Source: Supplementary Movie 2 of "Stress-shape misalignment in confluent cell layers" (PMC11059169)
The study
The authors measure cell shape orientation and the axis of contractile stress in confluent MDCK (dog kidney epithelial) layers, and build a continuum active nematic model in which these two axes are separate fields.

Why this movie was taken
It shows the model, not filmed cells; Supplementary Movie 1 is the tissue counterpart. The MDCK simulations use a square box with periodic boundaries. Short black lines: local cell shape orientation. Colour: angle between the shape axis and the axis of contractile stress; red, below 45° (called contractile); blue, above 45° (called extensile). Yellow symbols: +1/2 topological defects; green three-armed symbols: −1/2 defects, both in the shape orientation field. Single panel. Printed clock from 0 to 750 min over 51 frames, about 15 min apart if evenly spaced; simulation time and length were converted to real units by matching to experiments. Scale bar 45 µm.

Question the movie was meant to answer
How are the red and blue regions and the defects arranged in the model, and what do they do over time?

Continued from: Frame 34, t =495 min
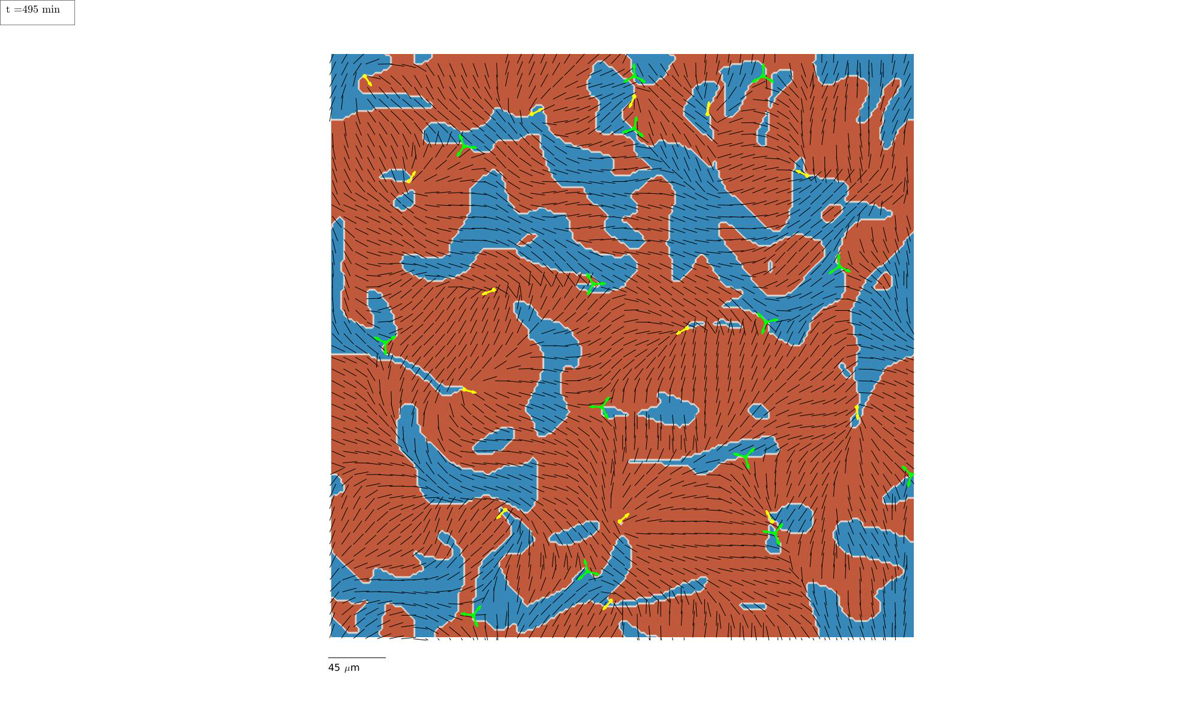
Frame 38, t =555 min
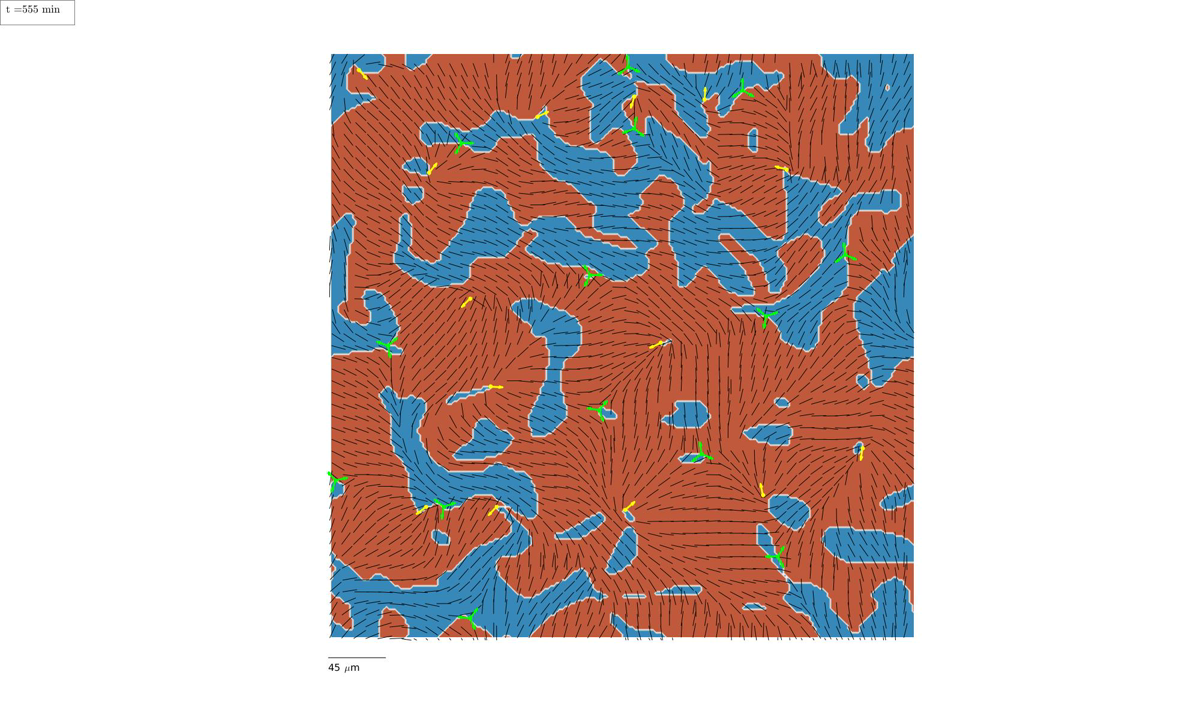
The model layer is in near balance: one pair forms and one annihilates, so about fourteen of each sign persist. The birth again falls on existing extensile tissue, at the lower edge of the L-shaped left-hand patch by 540 min. The pair parts only about 16 µm by 555, and its −1/2 now lies between two +1/2s. At the lower edge, the slowed +1/2 meets the nearby −1/2 after 540. The extensile band there recedes and the +1/2's wake breaks up, so mismatch largely resolves with the defects.

The lower-right pair born by 495 opens to about 50 µm, both members moving similarly, and contractile tissue spreads between them. Above it, a −1/2 drifts about 35 µm, fastest as its extensile strip breaks between 525 and 540. −1/2s thus move considerably when the surrounding shape field reorganises, probably pulled by elastic distortion and flow rather than self-propelled.

At top centre, the +1/2 between two −1/2s remains unpaired; probably opposing pulls nearly balance. At upper right, another pair closes to about 30 µm and may annihilate.

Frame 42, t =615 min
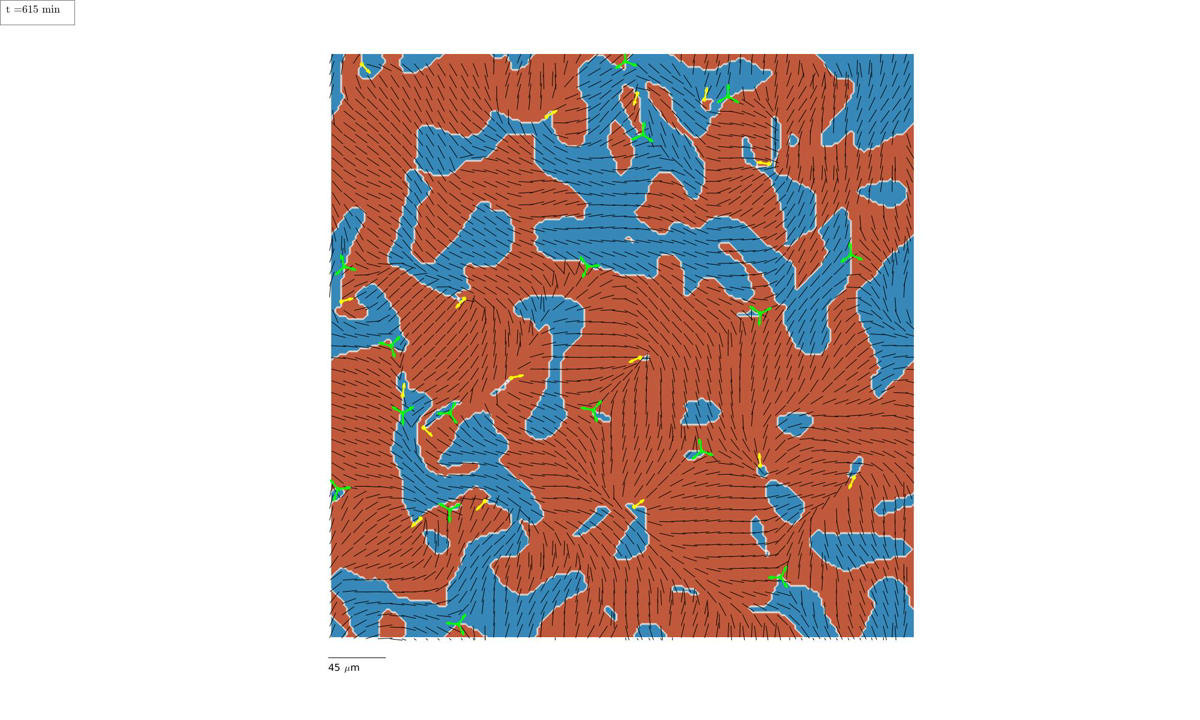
The model layer gains two defect pairs overall, with three births and one annihilation, so I count about sixteen of each sign. All births fall on existing extensile tissue. The left-edge strip breaks into a pair by 585 min, and another appears at the upper tip of the L-shaped left-hand patch by 615. The third forms on the wake of the nearby +1/2: its tail lengthens backward by 585, carries a pair by 600 and then separates from the runner. This is a second case of a wake seeding a birth.

At upper left, a pair annihilates between 600 and 615, and extensile tissue fills the contractile hole between its members. The large central domains fuse with no defect at the junctions, probably as misaligned regions grow together by rotation of either axis.

The lower-right pair opens to about 90 µm while the extensile strip between them shrinks. The predicted upper-right annihilation is still pending at about 17 µm, and the top-centre +1/2 remains balanced between two −1/2s.

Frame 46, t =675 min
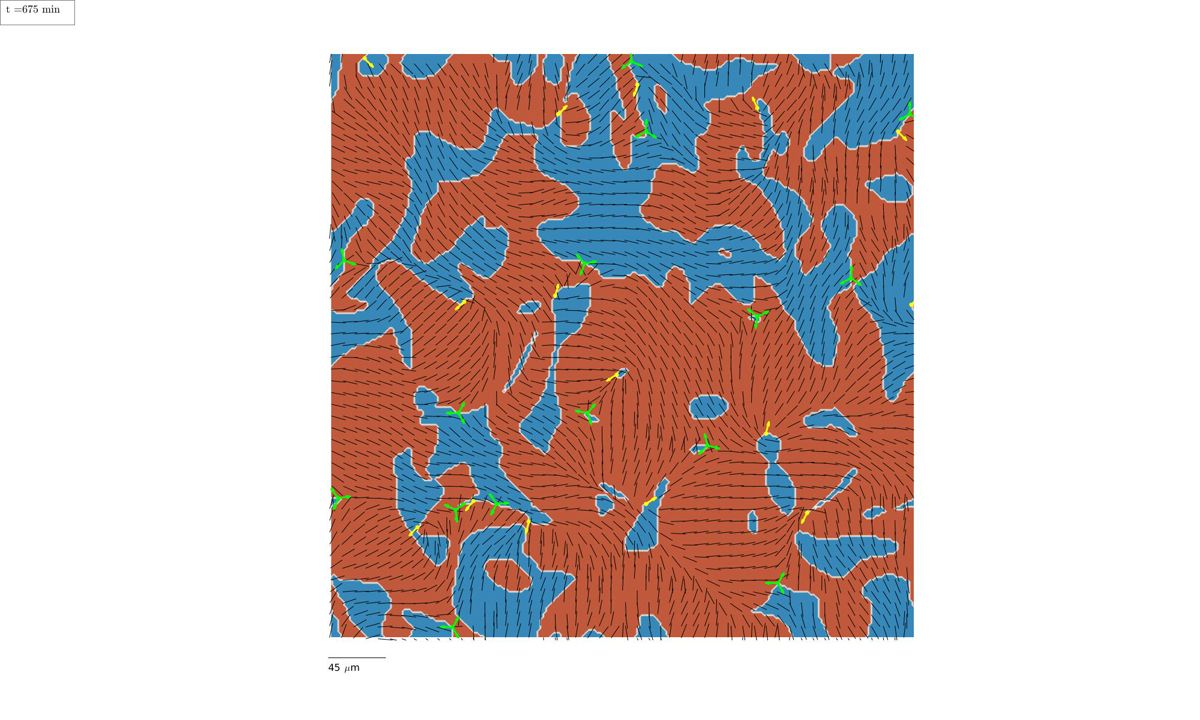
The model layer loses slightly more defects than it makes: three births and four annihilations leave about fifteen of each sign. At left, neighbours cancel both members of the pair born by 615 min: its −1/2 meets the wake-born +1/2 by 645, and its +1/2 keeps moving away from the birth site, reaches the −1/2 above and is gone by 660. The long-pending upper-right pair also annihilates by 660.

All births again fall on extensile tissue. At upper right, a pair appears by 645 and its −1/2 cancels the older +1/2 by 660, relaying the +1/2 about 35–40 µm. Another forms at the lower end of the L-shaped patch by 660 and opens to about 30 µm, leaving an older +1/2 between two −1/2s. The third appears near the right edge by 675.

The left-centre runner crawls about 25 µm by 660, then appears about 50 µm ahead, where the extensile hook has largely become contractile. An unseen relay through that hook is likely. It may next meet the −1/2 ahead.

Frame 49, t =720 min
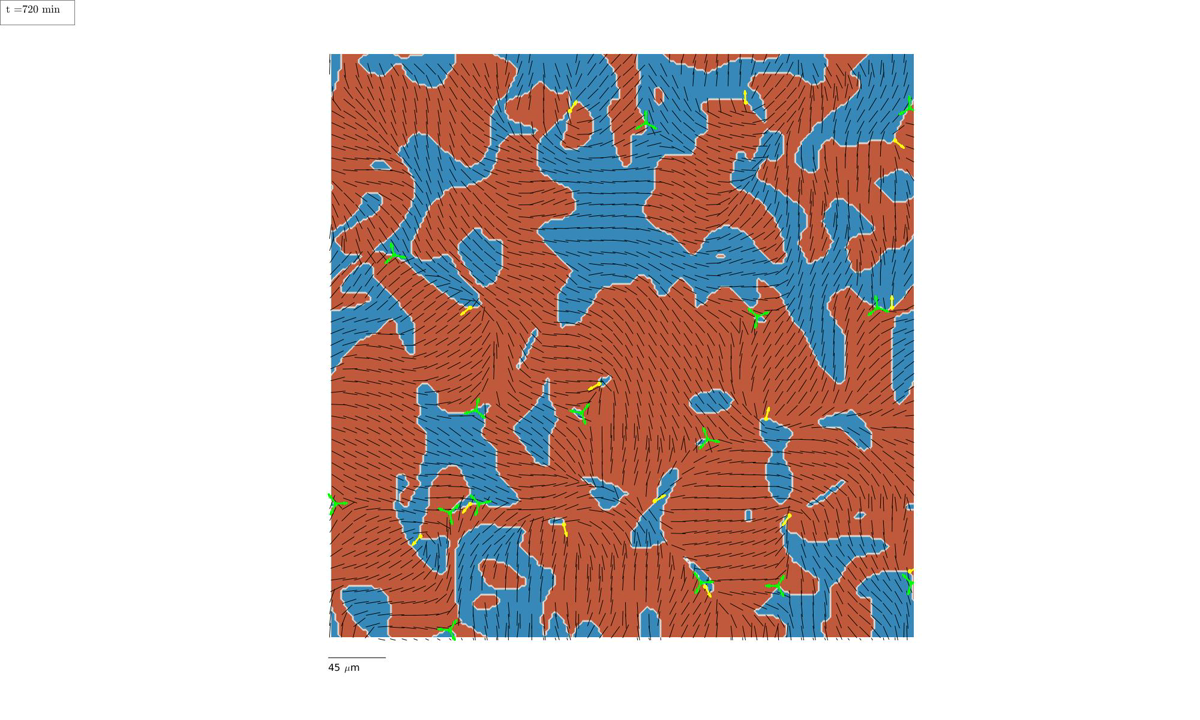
The model layer stays in balance, with two births and two annihilations leaving about fifteen pairs. I count one fewer +1/2 than −1/2, so one is probably hidden at the periodic boundary. The top-centre +1/2 finally escapes its deadlock, closing on the −1/2 above it by 705 min and cancelling by 720. Below the central domain another pair does the same, but its extensile wake has fused with the domain and persists.

One birth falls on the lower right-edge extensile patch by 720. The other, at lower right, starts in contractile tissue where near-vertical and near-horizontal shape axes meet: only a speck shows at 705, then a sliver carrying a pair. This supports the view that sharp bending matters more than patch size.

At the right edge, a −1/2 drifts about 30 µm and nearly meets a +1/2; they will probably annihilate. The left-edge −1/2 appears about 35 µm further on in the last 15 min, perhaps by an unseen relay.

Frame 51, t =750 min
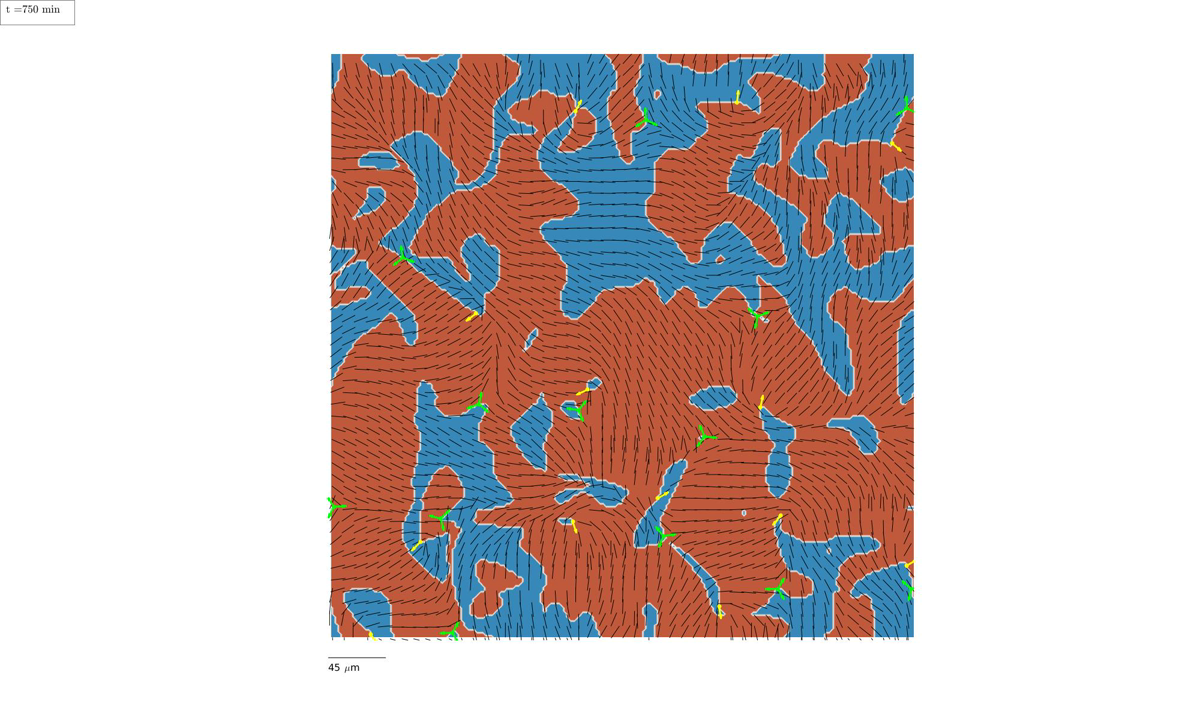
The model layer ends with two defect losses and no visible births, leaving thirteen of each sign. The right-edge pair annihilates by 735 min, as predicted, and so does the left-hand +1/2 with one of its flanking −1/2s. The extensile band survives at the right edge, while at left the two large domains fuse by 750. The missing +1/2 emerges at the lower edge by 735, supporting the suggestion that it was hidden at the boundary.

The lower-right pair opens to about 70 µm, mainly because its −1/2 travels some 45 µm, fastest in the first 15 min. That −1/2 is probably drawn toward the +1/2 in the patch ahead. An extensile strip still joins the parting pair, so separation does not always erase mismatch promptly. Nearby, a defect-free sliver breaks up and disappears.

Over 750 min, contractile tissue stays the majority while defects and patches keep turning over, but the balance drifts: extensile tissue grows from about 19% to 33% of the layer, mostly in its upper half. The model therefore keeps renewing its disorder without yet showing a steady share of misaligned tissue.

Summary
The model treats a confluent MDCK layer as two coupled fields, cell shape axis and contractile stress axis. In living layers, actomyosin contracts each cell and junctions pass the tension on, so a cell's shape also reflects its neighbours' pull. Where the axes lie within 45°, the layer pulls along its cells' long axis (contractile); beyond that, it pulls across it (extensile).

Contractile tissue stayed the majority, but extensile tissue grew from about 19% of the layer at 0 min to 33% at 750, splitting, fusing and shrinking locally. Shape defects came and went in opposite pairs: about nine at 0 min, ten at 240, fifteen at 405, sixteen at 615 and thirteen at 750. Nearly all visible births fell on or beside extensile tissue. The +1/2 defects moved about twice as fast as −1/2s (median net speed over 45 min about 0.25 against 0.12 µm/min), with bursts near 0.8 µm/min, some trailing extensile wakes. Wakes variously realigned, persisted or seeded new pairs. Probably active stress keeps bending cell alignment until it breaks, and annihilation and realignment relax it.

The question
Extensile regions are irregular minority domains, from specks to branches over 100 µm long, within contractile tissue (0, 240 and 750 min). About nine in ten defects lie within 5 µm of extensile tissue, against 44% of the layer's area, yet many extensile domains hold none. Both patterns keep turning over: pairs form mainly on extensile tissue, move apart or exchange partners, and annihilate (75, 180, 330 and 600 min). Defects can create, erase or outlive a mismatch.

The movie answers the arrangement and dynamics clearly, but cause only partly. Cell shapes turn through 180° around a defect, so unless the stress axis has a defect there too, some neighbouring tissue must be extensile. Part of the association is therefore geometry. Frames about 15 min apart hide some births and relays, and the movie alone cannot show that real MDCK layers behave this way.

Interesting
1. Extensile tissue usually precedes defect birth: it was already at the site one frame earlier in 27 of 32 visible births, against about 47% for random sites. Two less clear cases arose in sharply bent tissue, by 450 and 720 min. Misaligned stress may amplify bending. I am confident of the order, less of the cause. Test: map shape and stress in MDCK layers before births, against random sites; in the model, vary activity.

2. The +1/2s run tail-first in mainly contractile surroundings (about 99% of clear steps), but mostly head-first where extensile tissue surrounds them, though such steps are few. Contractile and extensile stress are known to drive them in opposite directions (PMC9929493), so their motion probably reports the local stress. Some also advance by relay: a new pair's −1/2 cancels the old +1/2, and the new one continues about 35–45 µm ahead (480 and 660 min). I am confident of the directions and fairly sure of the relays. Test: track defects, nuclei and local stress together every minute or two.

3. Extensile coverage rises mostly in the upper half (about 22% to 43%; lower half 17% to 23%), whereas the tissue counterpart, Supplementary Movie 1, varies between about 16% and 26% without such a climb. The rise is clear; whether it is incomplete settling or a long fluctuation is not. Test: run the model longer and repeatedly, and measure coverage in more tissues.

